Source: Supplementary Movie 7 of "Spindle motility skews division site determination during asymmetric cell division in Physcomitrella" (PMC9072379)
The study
The authors examine what TPX2, a conserved microtubule-associated protein, does in dividing cells of the moss Physcomitrium patens (Physcomitrella), using mutants, inducible RNAi and live imaging. The moss has five TPX2 genes.

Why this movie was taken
It shows example cells in which TPX2-5 was knocked down by RNAi, switched on with β-estradiol 4 days before imaging, in a line already carrying frameshift mutations in TPX2-1 to TPX2-4. Which of the two RNAi constructs each cell carries is not stated. The cells are protonemal apical cells (tips of growing filaments). Green is GFP-tubulin (microtubules); magenta is histone H2B with a red fluorescent tag (chromosomes). Four panels in a 2 by 2 grid each show a different cell, with the authors' category label printed on it; there is no control panel. Panels may end at different times and then stay black. Spinning-disk confocal, single focal plane, one image every 2 min; the printed clock runs from 0 to 188 min. Scale bar 10 µm.

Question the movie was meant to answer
How do the microtubules and chromosomes of each cell behave over time when TPX2-5 is knocked down?

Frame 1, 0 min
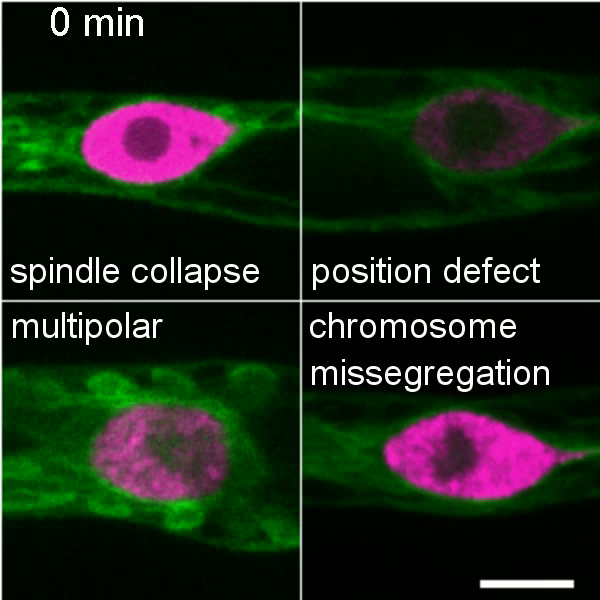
Each panel shows the tip cell of a moss filament, which grows at its apex and divides to add cells behind it. These cells have no centrosomes. In normal moss division, microtubules gather around the prophase nucleus, build a bipolar spindle after the envelope breaks down, and then form the phragmoplast, which lays down the new cell plate between the daughter chromosome sets. In animal cells TPX2 promotes microtubule nucleation near chromatin and activates Aurora A. Here TPX2-1 to TPX2-4 are already mutated and TPX2-5 is depleted, so the experiment asks which steps of spindle assembly, positioning and segregation fail when little TPX2 remains.

No cell has entered its spindle stage yet. Histone H2B fills an intact nucleus in each, leaving the nucleolus dark, while tubulin stays mostly outside. Three nuclei taper along the filament axis toward cytoplasmic microtubule bundles, suggesting that the cytoskeleton pulls on or holds the nucleus. The cell labelled "multipolar" has a rounder nucleus with grainier chromatin and a tubulin rim, so it is probably closest to, or already in, prophase; the rounded bodies beside it are probably chloroplasts, not microtubule structures. H2B brightness differs between cells, most likely through expression or display, so it does not measure DNA content.

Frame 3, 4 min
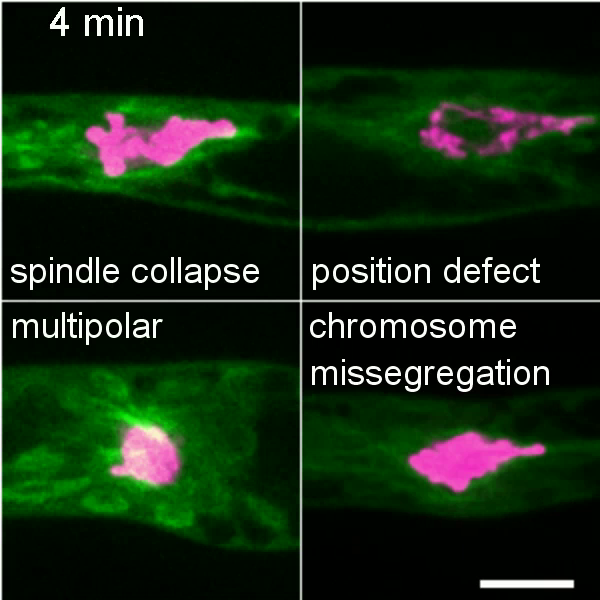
All four cells enter mitosis, and most nuclear envelopes have probably broken down, although no envelope marker shows this. By 2 min, three nuclei had resolved from diffuse histone H2B into thick chromatin strands. By 4 min their chromosomes have drawn together into masses and the nucleolus is no longer visible, although the "spindle collapse" chromatin still stretches about 16 µm along the filament. The "position defect" cell lags, with strands still around a dark centre. The sudden sharpening is probably condensation plus loss of unbound H2B into the cytoplasm.

The microtubule response differs between cells. In the "multipolar" cell, tubulin fibres gather mainly on one side of the chromatin, and tubulin overlaps a mass that has shrunk from about 14 to 6 µm. A one-sided start is not by itself a defect: in the paper's tip cells carrying tagged TPX2, microtubules also begin denser on one side of the nucleus, then form a bipolar spindle within a few minutes. The other three show no clear bipolar spindle yet. Their chromatin keeps its tapered tail, as if still tethered to cytoplasmic microtubules or retaining the nucleus's shape.

The "multipolar" nucleus was not clearly ahead, as I suggested: two others condensed alongside it, probably because the movies were aligned to this stage.

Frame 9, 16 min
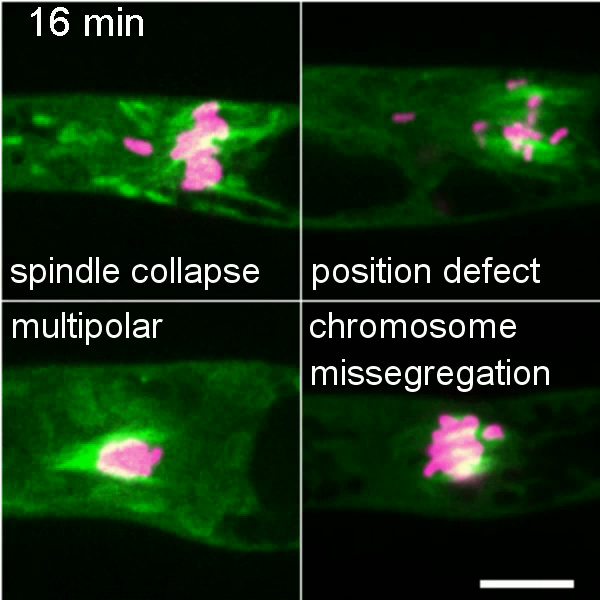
All four cells are in prometaphase: microtubules now reach the chromosomes, but none has built a clean bipolar spindle or begun anaphase. This is already slow: in the paper's TPX2-tagged tip cells, the spindle is bipolar within about 3 min of envelope breakdown and passes into a midzone array after about 10 min. In the "spindle collapse" cell, tubulin invades the chromatin by about 10 min. The mass turns into a ragged plate across the filament and drifts about 5 µm toward the vacuole, leaving one chromosome behind, so some alignment force works while capture is incomplete and the spindle is poorly anchored.

The "position defect" cell condensed later. Its chromosomes stayed strung along the old nuclear tail, then scattered around a sparse, off-centre microtubule array, with one far outside it; others may lie out of focus.

In the "multipolar" cell, fibres first lie along one flank of the chromatin and taper at both ends at 10 min, like half a spindle. By 16 min they converge on one strong pole, from which two arms embrace the chromosomes, with no clear opposite partner. Multipolarity is not yet visible. The "missegregation" cell has bundles threading its chromosomes, with one peripheral.

Low TPX2 probably leaves too few chromatin-nucleated microtubules, and unattached chromosomes may be delaying anaphase through the checkpoint.

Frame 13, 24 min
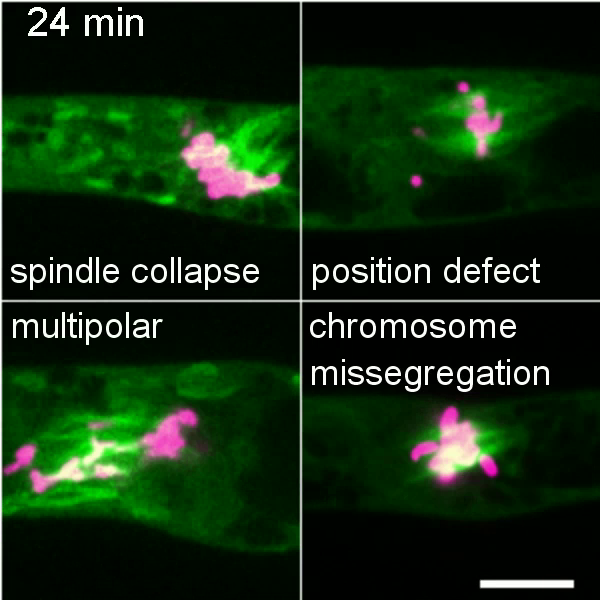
The "multipolar" cell loses control of its chromosomes. Its strong single pole proves transient. By 20 min it has given way to separate bundles that leave the chromatin in different directions, which may be brief multipolarity, although no extra pole lasts into the next frames. The chromatin stays compact until 22 min. Within the next 2 min chromosomes spread over about 20 µm along the filament, threaded by several poorly focused bundles. This could be a disordered anaphase or unseparated chromosomes pulled in different directions; H2B alone cannot tell.

The "position defect" cell instead organises: most scattered chromosomes gather into a narrow plate across a small, roughly bipolar spindle, which shifts about 5 µm away from its earlier site. Capture and alignment therefore still work, though strays remain and anchoring is weak.

In the "spindle collapse" cell, microtubules persist mainly on the vacuole side. The plate tilts and moves that way, probably because pulling is unbalanced, while the stray follows, dimming as it probably leaves focus.

The "missegregation" cell has a short spindle around its plate, but chromosomes still protrude, so alignment remains incomplete and anaphase has not begun.

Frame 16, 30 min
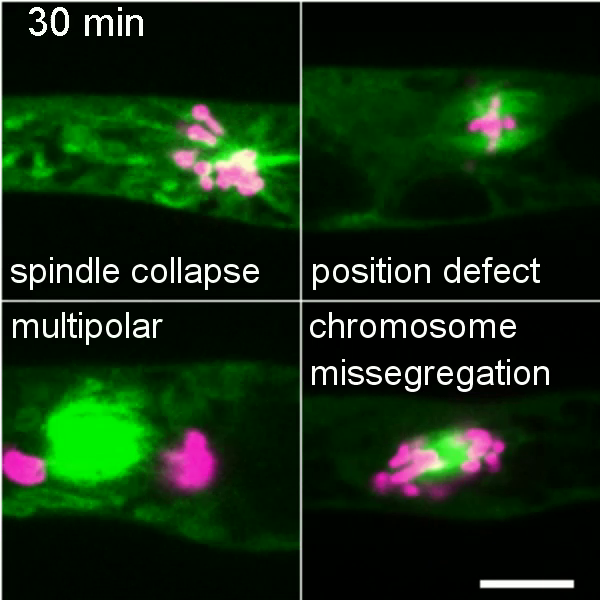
Two cells have now entered anaphase, while the other two remain in mitosis with undivided chromosomes. In the "multipolar" cell, the stretched chromatin resolves by 26 min into two masses, now about 18 µm apart and compacting. Tubulin between them thickens and broadens into a dense array, probably an early phragmoplast. This favours disordered anaphase for the scatter at 24 min, and shows that low TPX2 still permits segregation and strong midzone microtubule assembly, although equal sharing is unproven.

The "missegregation" cell still had peripheral chromosomes at 28 min. Within 2 min its chromatin splits into two ragged sets around central microtubules, with chromosomes trailing along one edge. Anaphase probably began before all were properly aligned.

In the "spindle collapse" cell, microtubules focus into an aster on the vacuole side. Most chromosomes crowd near it while several come loose and lag behind, as expected if bipolarity is lost.

The "position defect" cell stays in metaphase-like alignment, its strays apparently gathering toward the plate or leaving focus.

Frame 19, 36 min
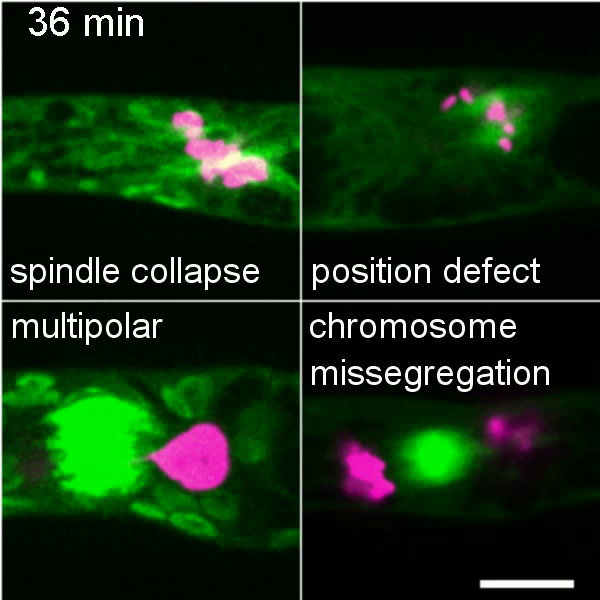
The "multipolar" cell moves into telophase and early cytokinesis. Its phragmoplast widens across the filament from about 8.5 to 12 µm, as expected when microtubules are added at its edge, while its length along the filament stays about 9-11 µm; the saturated tubulin signal hides any midline. Dark gaps open in one daughter nucleus by 34 min, so its chromatin is probably decondensing. At 36 min it vanishes while the other nucleus appears larger and sharper, a jump that is at least partly a focus shift. Both had a point toward the phragmoplast with a faint thread, possibly a chromatin bridge.

In the "missegregation" cell, the chromosome sets separate from about 7 to 16 µm, with tubulin condensing between them. Laggards sit in or beside the midzone at 32-34 min but are gone by 36 min. In kinetochore-depleted moss cells, laggards that clear within about 4 min do not block cytokinesis [PMC6433463], so this cell may still divide. The sets look unequal, but one is leaving focus.

The "spindle collapse" chromosomes part into two groups, then reconnect as the aster weakens: this is shuffling, not anaphase.

The "position defect" plate breaks up as spindle tubulin dims, partly perhaps through a focus shift. Strays reappear outside it, so their earlier disappearance was probably loss of focus rather than alignment.

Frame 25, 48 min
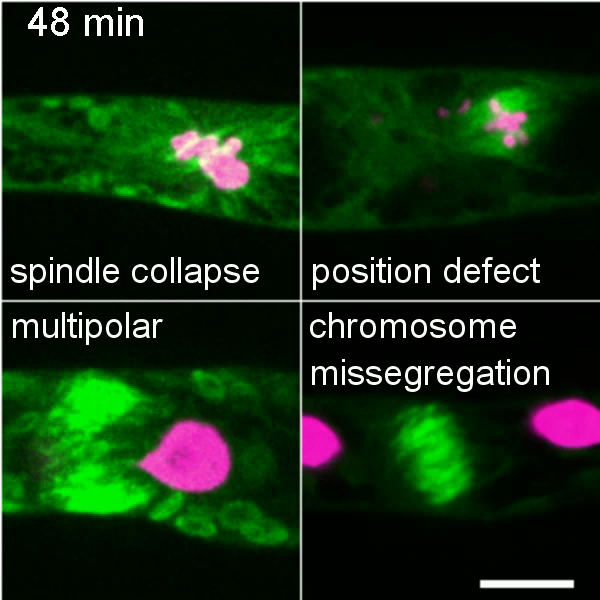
The two segregating cells build their partitions, while the other two stay in prolonged mitosis. In the "multipolar" cell, the phragmoplast starts to clear at its centre at 46-48 min but stays dense beside both side walls. This outward-moving ring suggests that the plate forms from the middle, although no plate marker shows it. The visible nucleus regains a darker, nucleolus-like patch; its thread is no longer clear, so a bridge remains unproven.

The "missegregation" phragmoplast widens from about 7 to 11 µm and tilts. Its chromatin swells into smooth nuclei about 28 µm apart. A side lobe persists on one set until 46 min, but the other set's sudden brightening shows that focus exaggerated the earlier inequality.

In the "spindle collapse" cell, loose chromosomes are drawn into one clump among radiating microtubules, without segregation. The "position defect" spindle recovers tubulin around a ragged chromosome group, so its break-up was temporary or a focus effect. Several chromosomes remain outside, probably uncaptured and still delaying anaphase.

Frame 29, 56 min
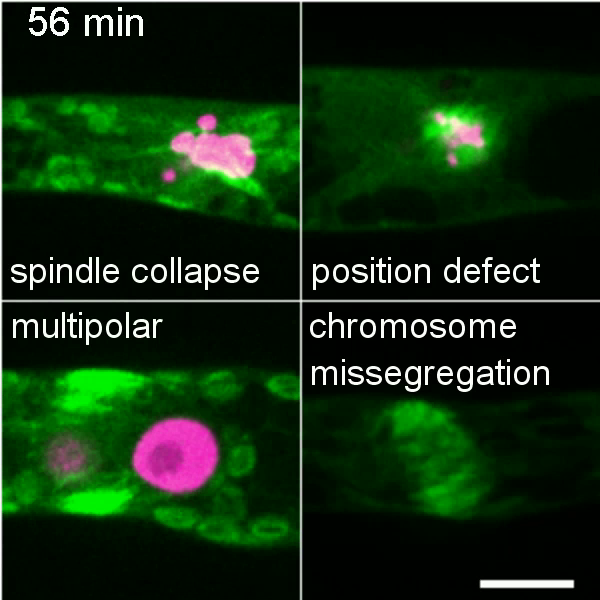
The two cells that segregated are finishing cytokinesis, while the other two remain in mitosis with unstable chromosome capture. In the "multipolar" cell, the phragmoplast thins against both side walls as its centre empties. The daughter nucleus loses its point by 56 min and rounds up around a single large nucleolus-like region, probably as tension on it relaxes. A faint H2B body about 4 µm wide emerges between the phragmoplast edges. It could be the sister nucleus returning to focus or chromatin left near the plate.

The "missegregation" nuclei move steadily out of view to either side, as the dimming phragmoplast reaches the side walls with little central clearing.

The "position defect" spindle glides about 5 µm away from the large, probably vacuolar space at a steady pace, so the whole array is mobile. It loses distinct poles, and one stray nears the side wall before disappearing.

In the "spindle collapse" cell, at least two chromosomes separate from the clump, so gathering did not secure them.

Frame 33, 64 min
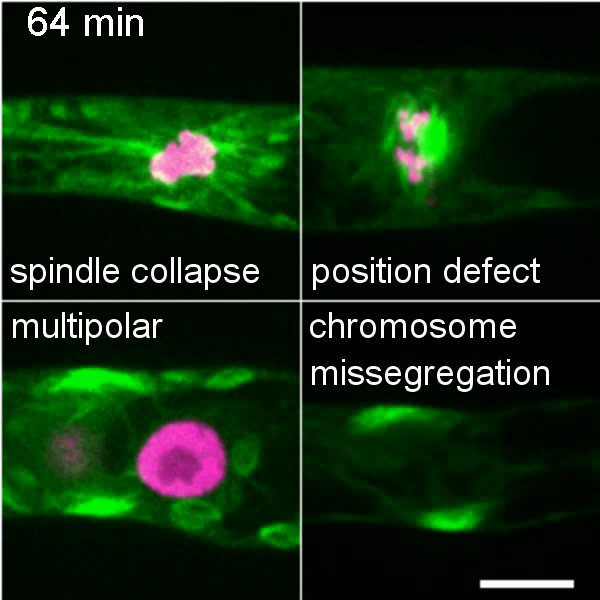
The "position defect" cell probably enters anaphase at last, about an hour after condensation. Its array moves about another 4 µm away from the vacuole while strays come and go around it. Between 62 and 64 min, its chromosomes shift from a central cluster to an arc beside a dense tubulin mass, which resembles a midzone or early phragmoplast. The arc consists of two lumps about 4 µm apart across the filament. These may be the two parting sets, which would make the spindle axis nearly transverse; a set hidden out of focus, or one-sided microtubule growth without sister separation, is still possible.

The "spindle collapse" cell draws its loose chromosomes into one compact clump by about 60 min, although some could be out of focus. Long microtubule bundles fan out from it along the cell by 64 min. The chromatin stays lumpy and condensed, so the cell has lost bipolarity but not clearly left mitosis.

The "missegregation" phragmoplast clears centrally by 60 min, so clearing was late rather than absent. Its surviving edges are offset by about 5 µm, implying an oblique new partition. In the "multipolar" cell the phragmoplast edges thin further as fine cytoplasmic microtubules return; the faint H2B body persists, its identity unresolved.

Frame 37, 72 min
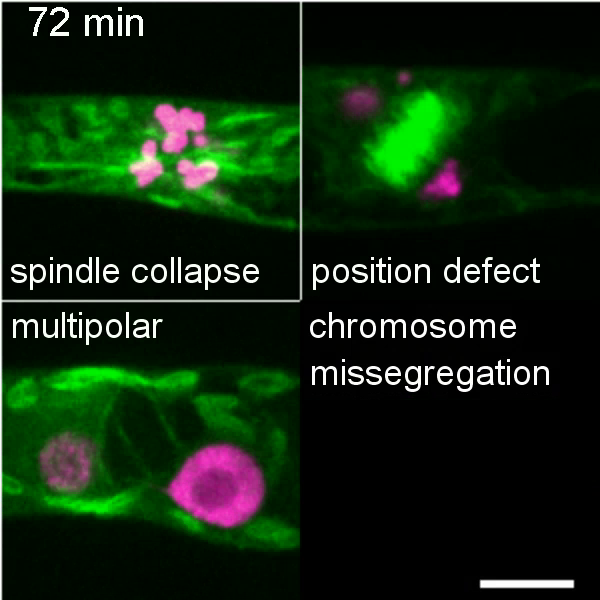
The "position defect" cell completes segregation and starts cytokinesis, confirming its late anaphase. The two lumps of the arc part from about 4 to 10 µm by 66 min and to about 12 µm by 72 min, with the tubulin mass between them. Their axis starts nearly transverse and turns to about 45° to the filament as the phragmoplast broadens between them, so a misoriented spindle is probably setting an oblique division. A chromosome lingers at the edge of the midzone at 66 min, and a small H2B fragment by the side wall may be an uncaptured chromosome.

In the "spindle collapse" cell, chromosomes loosen, regroup and split into three condensed clusters. Without a midzone, this is renewed scattering rather than anaphase.

In the "multipolar" cell, the faint H2B body resolves into a round, granular nucleus about 6 µm wide, probably the sister. The larger nucleus moves about 4 µm away from it and regains a point facing it, suggesting a pull from microtubules or a residual chromatin bridge.

The "missegregation" recording ends after 68 min.

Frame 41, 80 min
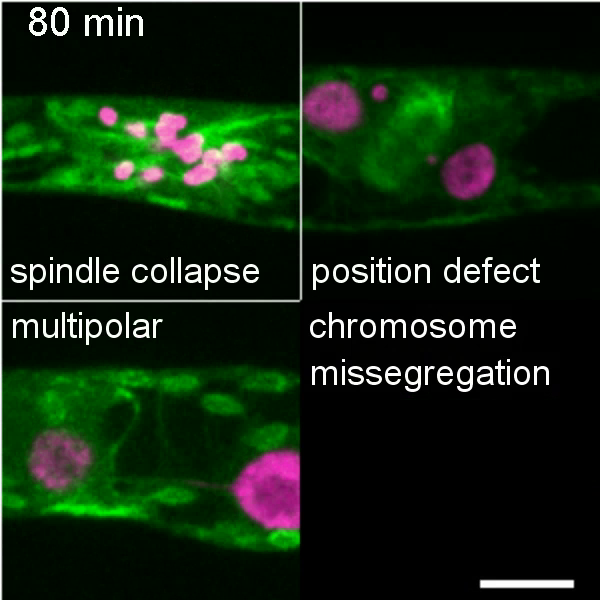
The "position defect" cell exits mitosis and rebuilds its nuclei, but some chromatin is left outside them. Its phragmoplast elongates across the cell to about 14 µm and thins at the centre by 74-76 min, as a normal expanding one does. It then dims sharply after 76 min, with both ends still about 2-3 µm from the side walls and more tubulin left at one end. It therefore begins to dismantle before spanning the cell, which puts the new partition in doubt; in moss, augmin loss also makes phragmoplasts vanish before reaching the cortex [PMC5371999].

The chromosome sets swell into smooth nuclei about 6 µm wide, which part from about 12 to 16 µm, and their axis turns toward the filament while the phragmoplast stays tilted. The side-wall fragment rounds into a 1.6 µm body, and a smaller one sits beside the other nucleus. Both are probably micronuclei, formed from chromosomes missed by the spindle.

In the "multipolar" cell, the larger nucleus moves about 6 µm farther from its sister. By 78-80 min it trails an H2B-positive thread at least 5 µm long, which strengthens the case for a chromatin bridge, although its far end is not visible.

The "spindle collapse" chromosomes scatter, regroup and scatter again over about 16 µm among long microtubule bundles. They stay condensed, so the cell still appears to be in mitosis.

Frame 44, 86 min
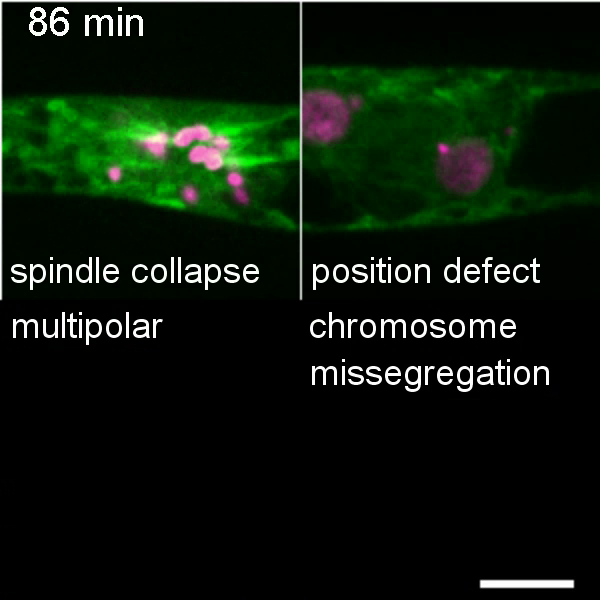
The "position defect" cell returns to interphase organisation. The last phragmoplast tubulin shrinks to a patch by one side wall, then gives way to a fine cytoplasmic network by 86 min. No dense tubulin is seen reaching the opposite wall, so the phragmoplast may never have spanned the cell. Both small H2B bodies, separated from the nuclei by 1-2 µm at 80 min, come to touch the nearer nucleus by 84 min. They remain distinct at 86 min, so this is contact or overlap, not proven fusion; cytoplasmic microtubules probably carried them or the nuclei together. A faint third spot appears on the vacuole side.

In the "multipolar" cell, whose recording ends after 84 min, the nuclear point faces a tubulin-lined cytoplasmic strand leading to the side-wall bundle, and the faint H2B thread enters that strand. Microtubule pulling therefore explains the point at least as well as a chromatin bridge, which stays unproven.

The "spindle collapse" chromosomes gather into two loose groups, then spread again among bundles. Still condensed after over 80 min, they suggest sustained checkpoint arrest.

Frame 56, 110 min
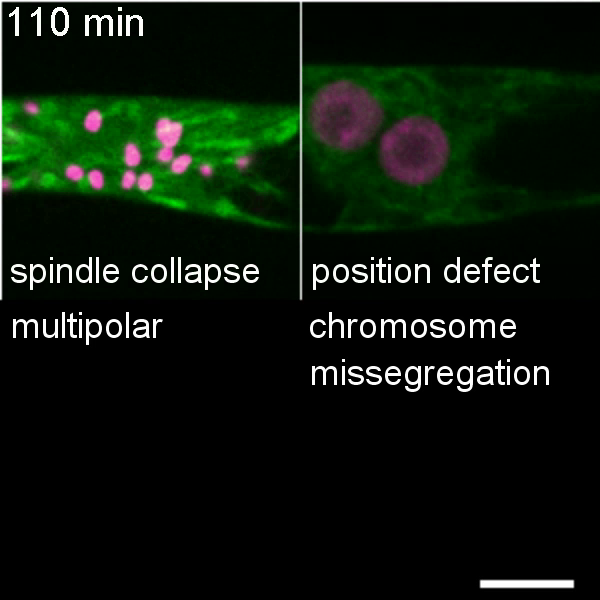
The "spindle collapse" cell loses what remains of its chromosome grouping. Until 106 min most chromosomes ride in two or more shifting clusters, with bundles converging on some of them. By 110 min about a dozen compact H2B bodies lie scattered over at least 26 µm and the array between them thins. Without stable poles, microtubules still move chromosomes but cannot hold them together. Smooth, bright and about 2 µm wide, these bodies have not decondensed, so arrest probably continues. Sister chromatids may be separating after the long delay, but clump dispersal alone could explain the extra bodies.

In the "position defect" cell, the daughter nuclei turn back toward each other. Their centres close from about 16 to 8 µm, mostly by 102 min, then stop almost touching as the nuclei swell to about 7.5 µm and regain nucleoli. Cytoplasmic microtubule motors probably drive this. No partition is visible between them, and they move as if no plate restrained them, the sign used to score failed cytokinesis in moss, where nuclei of multinucleate cells also lie very close together [PMC6433463]. With the phragmoplast lost before it visibly spanned the cell, cytokinesis probably failed, although no plate marker proves it, and my inference of a lasting oblique division is doubtful. The small H2B bodies disappear, through fusion or loss of focus.

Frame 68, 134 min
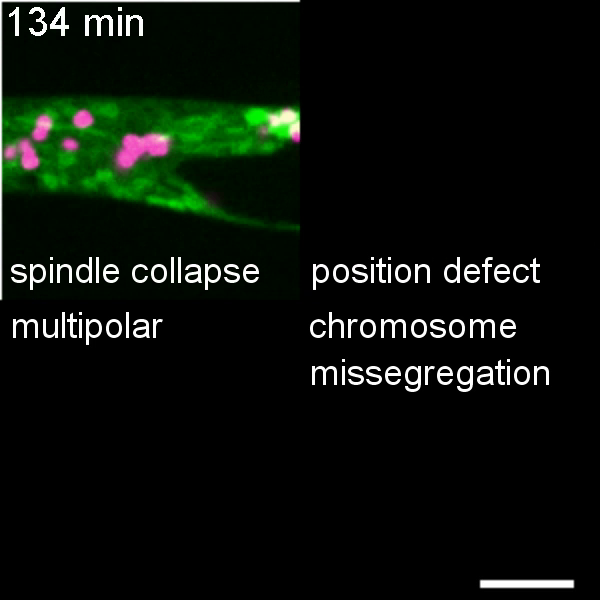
The "spindle collapse" cell still moves its chromosomes, and one group of them regains a dense microtubule array. Around 114 min the H2B bodies sit in two groups at least 12 µm apart, which looks like separation. The groups then break up along the whole visible length of the cell, some strung beside the vacuole. One body appears in the thin cytoplasm along the side wall, so chromosomes can travel well away from any common array, probably along cytoplasmic microtubules. By 130 min most visible chromosomes regroup into two clumps about 8 µm apart.

From 132 min an intense tubulin focus with its own chromosome cluster slides in from beyond the imaged region on the vacuole side, and at 134 min it lies about 15 µm from the central clump. It was therefore assembled out of view, probably as a local spindle-like array around part of the chromosome set. The cell still concentrates microtubules, but in one place and not around all its chromosomes. The chromosomes remain condensed, consistent with continued arrest; regrouping and focus changes make their number no test of sister separation.

The "position defect" recording ends after 112 min with no partition seen between its nuclei.

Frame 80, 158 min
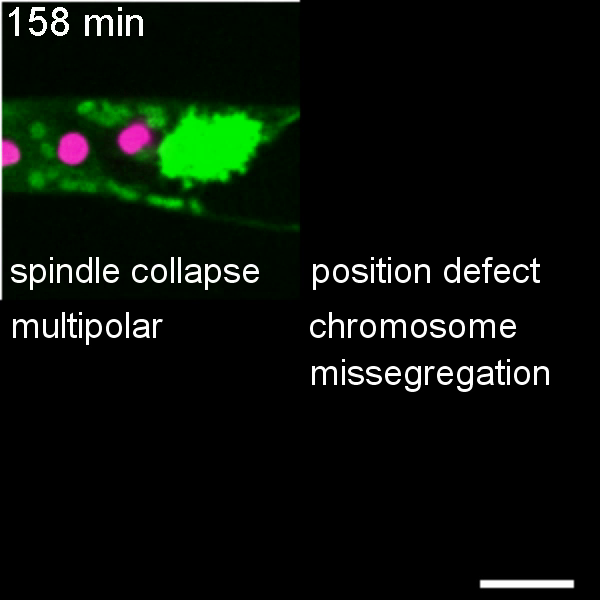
The "spindle collapse" cell probably leaves its long mitotic arrest, with a small local anaphase rather than an ordered division of the whole set. At 134-136 min a row of chromosomes lies within the tubulin focus. By 138 min chromosomes sit at opposite ends of it, about 4 µm apart; by 140 min they are about 8 µm apart with solid tubulin filling the gap, and by 142-144 min faint H2B lies at both flanks about 10 µm apart before the far side is lost from view. This resembles anaphase of the few chromosomes in a local spindle, though sister separation is unproven. Most other visible chromosomes lie outside it and are not divided by it.

The mass between them then behaves as a phragmoplast. It grows to about 11 by 8 µm by 158 min and frays into fine bundles at its edges, while the long cytoplasmic microtubules thin out, as if it were taking up the available tubulin. Low TPX2 therefore does not prevent massive microtubule assembly at exit.

The chromosomes stay lumpy until 150 min, then coalesce within about 8 min into smooth round bodies about 3 µm wide, probably micronucleus-like, though no envelope marker shows this.

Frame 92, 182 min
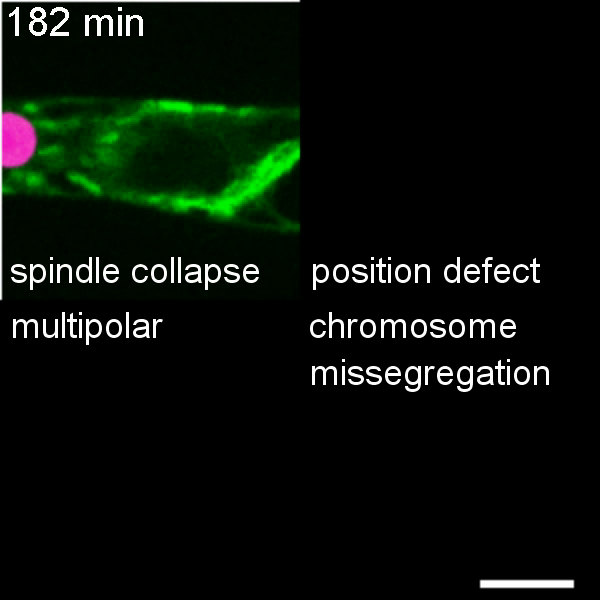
The "spindle collapse" cell is now clearly back in interphase-like chromatin organisation, and its tubulin mass matures like a phragmoplast. The mass turns mottled by 160-162 min, then hollows out between 166 and 170 min as tubulin builds up at its rim and against both side walls. Its mottling lacks the parallel fibres seen in the other cells' phragmoplasts, which were cut side-on, so many microtubules probably point toward the viewer. A phragmoplast seen obliquely or nearly face-on would look like this, and its expanding edge would then appear as a closed ring around an empty centre about 10 µm long. The oblique band on the vacuole side fits part of that ring. The phragmoplast is thus probably misoriented rather than shapeless; no plate marker shows whether it builds a partition.

The H2B bodies withdraw from the array one after another. The nearest blurs at 166-170 min, then travels roughly 11 µm away in 12 min, probably along cytoplasmic microtubules. It enlarges from about 3 to nearly 6 µm, mainly through decondensation, though fusion or refocusing may contribute. No chromatin appears on the vacuole side in this plane, but for a tilted array a sister set could lie above, below or beyond the imaged region.

